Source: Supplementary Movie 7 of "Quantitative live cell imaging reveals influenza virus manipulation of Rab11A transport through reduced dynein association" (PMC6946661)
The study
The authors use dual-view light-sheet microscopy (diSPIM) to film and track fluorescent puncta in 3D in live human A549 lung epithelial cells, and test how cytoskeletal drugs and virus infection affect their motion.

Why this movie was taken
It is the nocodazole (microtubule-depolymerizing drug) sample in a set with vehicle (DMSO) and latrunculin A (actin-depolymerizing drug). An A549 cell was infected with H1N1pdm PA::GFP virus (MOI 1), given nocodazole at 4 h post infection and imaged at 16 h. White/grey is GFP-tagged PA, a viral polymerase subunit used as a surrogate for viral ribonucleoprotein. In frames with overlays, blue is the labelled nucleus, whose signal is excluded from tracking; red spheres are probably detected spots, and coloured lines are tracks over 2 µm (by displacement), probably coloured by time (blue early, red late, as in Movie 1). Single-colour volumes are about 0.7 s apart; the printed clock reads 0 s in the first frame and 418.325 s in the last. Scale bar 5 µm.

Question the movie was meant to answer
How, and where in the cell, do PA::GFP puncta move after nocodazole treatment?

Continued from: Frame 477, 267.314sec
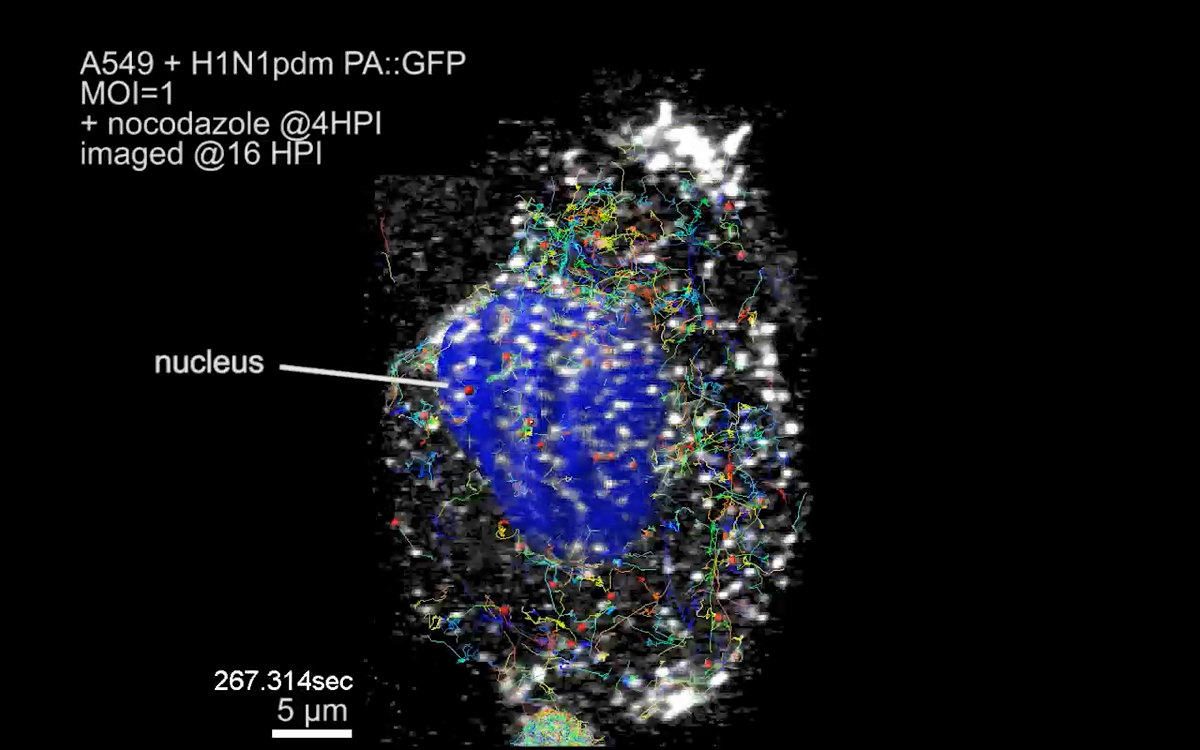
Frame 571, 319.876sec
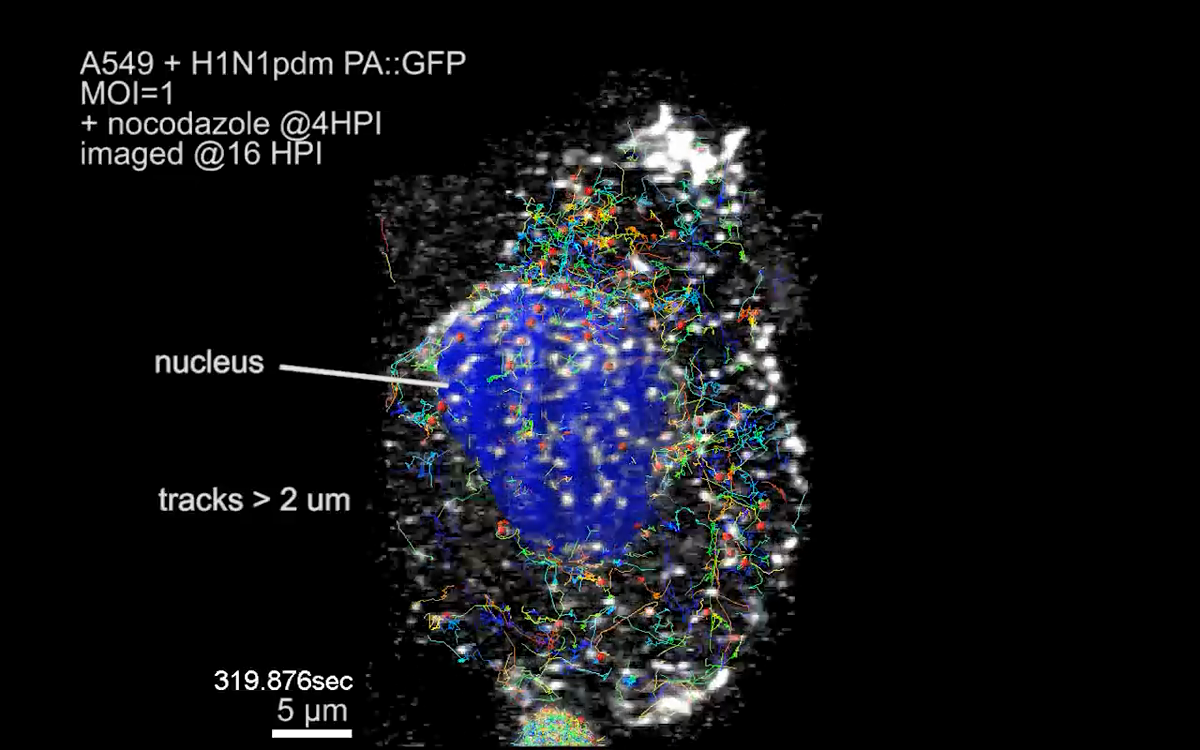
The cell keeps rebuilding its cortical viral cargo stores while puncta deeper in go on occupying the same neighbourhoods. On the margin flanking the nucleus, separate puncta draw into a nearly continuous line by about 276 s, which partly opens and closes again until about 303 s, then splits into spots and short chains by 320 s. This repeats the cycle seen earlier, as expected if vRNP-bearing membranes gather reversibly on the cortex. At the opposite pole, the granular cluster stretches into streaks by about 285 s and ends as a smoother arc following the cell edge, possibly through spreading along cortical actin, though tilting could contribute.

The track pattern does not grow, so it summarises a fixed set of movements over the recording rather than showing motion now. The marked puncta sit almost only on these tracks, while several hundred others are unmarked; the marks therefore seem limited to puncta that passed the 2 µm cutoff. Their lying inside the tangles follows from that selection and is not separate evidence of local wandering. One punctum overlying the nucleus stays within a small tangle until about 311 s and is indistinct by 320 s, so it was confined for over 40 s, but its fate is unknown. The bright punctum at the nuclear edge is still at its original site.

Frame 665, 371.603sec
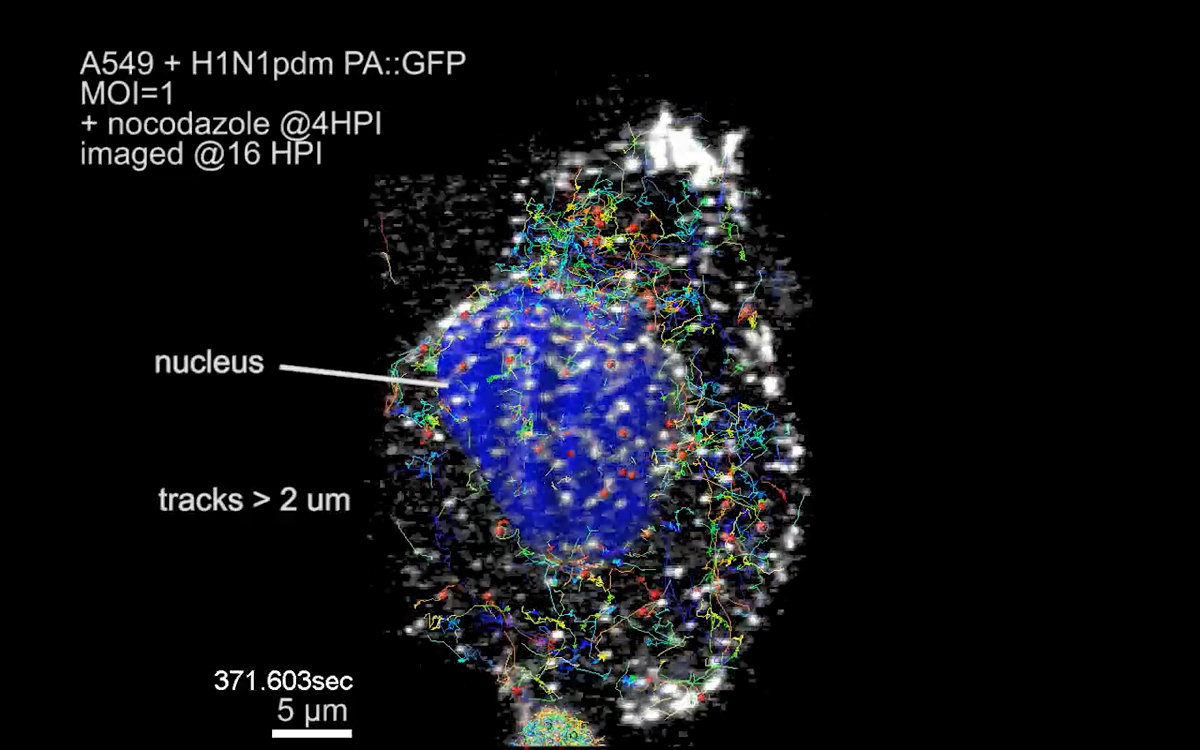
Without microtubules, viral cargo at the margin flanking the nucleus gathers and splits within tens of seconds but stays at the same stretch of cortex. Separate puncta there draw into a nearly continuous line by about 328 s, become beaded by 337 s, then form a short bar by 345 s. After separating into clumps around 354 s, they end as a thicker, irregular aggregate. This looks more like reversible clustering of vRNP-bearing membranes on a changing cortex than steady delivery, although tilting or depth shifts could contribute. The cluster at the opposite pole loses its smooth arc too and is at its most fragmented around 347 to 355 s, when its densest area is about 3 µm², down from about 4 µm² earlier in the interval; it ends granular.

By contrast, one detected punctum overlying the side of the nucleus near the flank sits at the same place throughout the 52 s. A punctum has held that site since about 98 s, some 270 s in all, so stable confinement, probably by tethering or crowding, is firm here. If its mark means it passed the 2 µm cutoff, it may have moved at another time or in depth, or the track may be a linking error. Puncta in the cytoplasm beside the nucleus still turn over, so mobility differs between nearby cargoes, and I can follow no clear run between regions.

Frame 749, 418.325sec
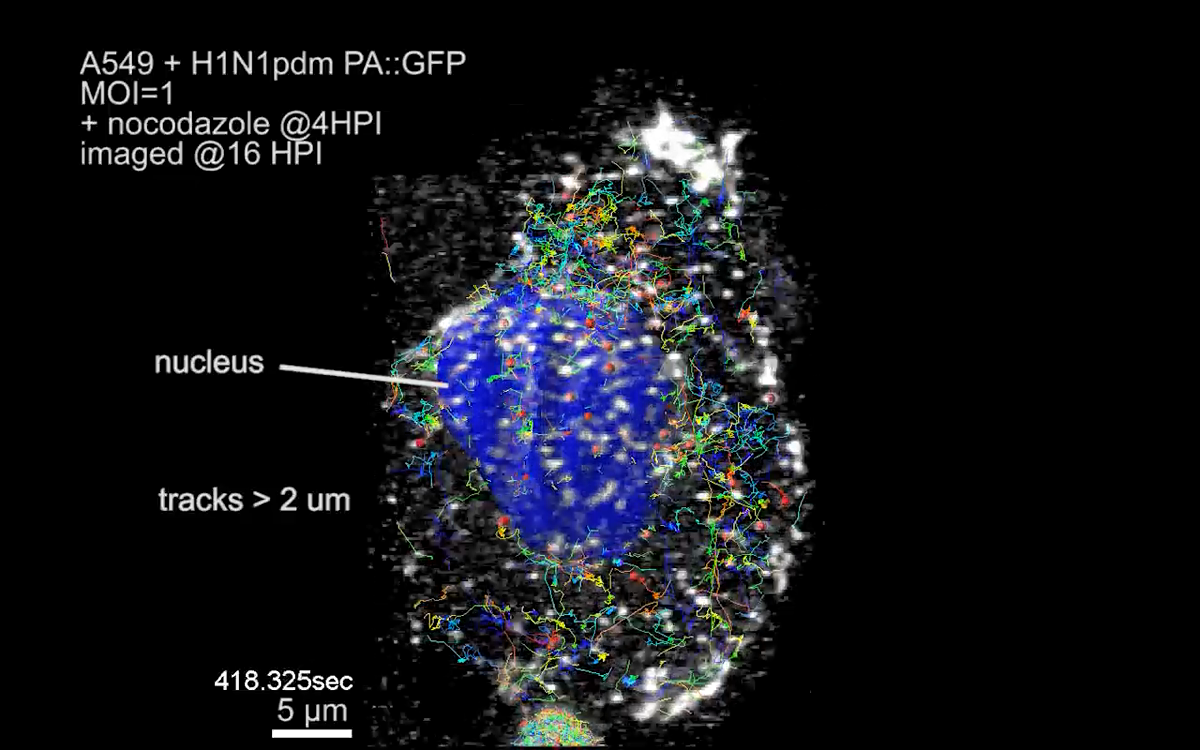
Right to the end, the cell holds some viral cargo still while rearranging the rest locally. The detected punctum over the flank side of the nucleus is in the same place throughout, extending the confinement at that site to about 320 s. A second, over the other half of the nucleus, also holds position for these 47 s, probably through tethering or crowding.

At the cortex, the thick aggregate beside the nucleus separates into distinct clumps by about 395 s, then becomes a narrow beaded row along the margin by 411 s. The granular cluster at the opposite pole draws its fragments together into streaks and a long arc along the edge, from about 380 s, and its densest area grows back from about 3.5 to over 4 µm². Because it has taken this shape before, reversible spreading along cortical actin remains plausible, though tilting could contribute.

Overall, the cargo in this nocodazole-treated cell is of two kinds: puncta over the nucleus and in the cortical stores that mostly keep their places, and puncta in the perinuclear and flanking cytoplasm that keep turning over locally, with a few longer excursions. Actin's role is still a guess. In published work latrunculin did not alter fusion or fission of influenza inclusions, whereas nocodazole greatly reduced both (PMC6456594). Slowing by the drug can only be judged against DMSO.

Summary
Influenza-infected cells make vRNPs in the nucleus and, from other work, send them on Rab11A membranes to the plasma membrane for packaging. In this cell, nocodazole should have removed most microtubules, although they were not imaged. Nuclear PA stays steady through 127 s, before the nuclear overlay covers it. Two kinds of puncta coexist. Over the nucleus most hold still: in the first 127 s about 77% have one at the same spot 10 s later and 60% at 45 s. In the cytoplasm facing the largest patch and along the flank only about a quarter do at 10 s, and little more than chance at 45 s. A punctum at the nuclear edge keeps one site within about 0.3 µm from 0 to at least 266 s. Cortical stores hold their sites but remodel: at one pole, a dense bar breaks up by 164 s, compacts by about 190 to 198 s, loosens by 261 s, is most fragmented near 350 s and draws into an arc from about 380 s. The largest patch lasts all 418 s at nearly constant bright area (11 to 12.5 µm²) while changing outline. Actin could drive the reshuffling, but that is a guess.

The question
The movie answers partly. After nocodazole, PA::GFP puncta still move, mostly by wandering and doubling back locally, with a few straighter runs. The tracks shown from 267 s cover the whole recording and mark only puncta that passed the 2 µm cutoff. They are densest in the perinuclear cytoplasm facing the largest cortical patch and along the flank, sparser on the other side of the nucleus, almost absent from the largest patch and few in the opposite store. Raw frames agree: the track-rich zones are where puncta turn over fastest. Crowding, the cutoff and noise (the body at the lower end, tracks outside the cell) bias the map. Against the DMSO movie, cytoplasmic turnover and linked projected steps are similar, so no clear slowing shows there, but this comparison is one cell each and misses fast runs. Puncta over the nucleus are stiller here (60% against 19% at 45 s), and no such large cortical patches are seen in the imaged DMSO field. Other work reports reduced motility and accumulation near the plasma membrane after nocodazole (PMC10695400).

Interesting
1. The cortical store at one pole repeatedly loosens and regathers in place. It could be held on cortical actin or be a membrane-associated condensate. I am fairly sure of the shape changes, less of the cause, because tilting could contribute. In published work latrunculin did not alter fusion or fission of viral inclusions (PMC6456594), which argues against a simple actin motor. Imaging PA with Rab11A, F-actin and a membrane marker, with photobleaching to measure exchange, would test this.

2. Most puncta over the nucleus hold still, many for minutes, while those in nearby cytoplasm turn over in about 10 s. I am sure of the contrast, not of its cause: the still ones may be tethered vRNP membranes in thin cytoplasm or PA foci inside the nucleus. Tracking all puncta in 3D with a nuclear envelope marker and Rab11A, without a displacement cutoff, would separate these.

3. Long-displacement tracks are sparser on one side of the nucleus. Cytoplasm there may be thinner, or surviving microtubules or Rab11A membranes may lie elsewhere. The pattern is clear, but uneven detection could cause it. Normalising tracks to local punctum density and cell volume, then staining tubulin in the same cell, would test this.

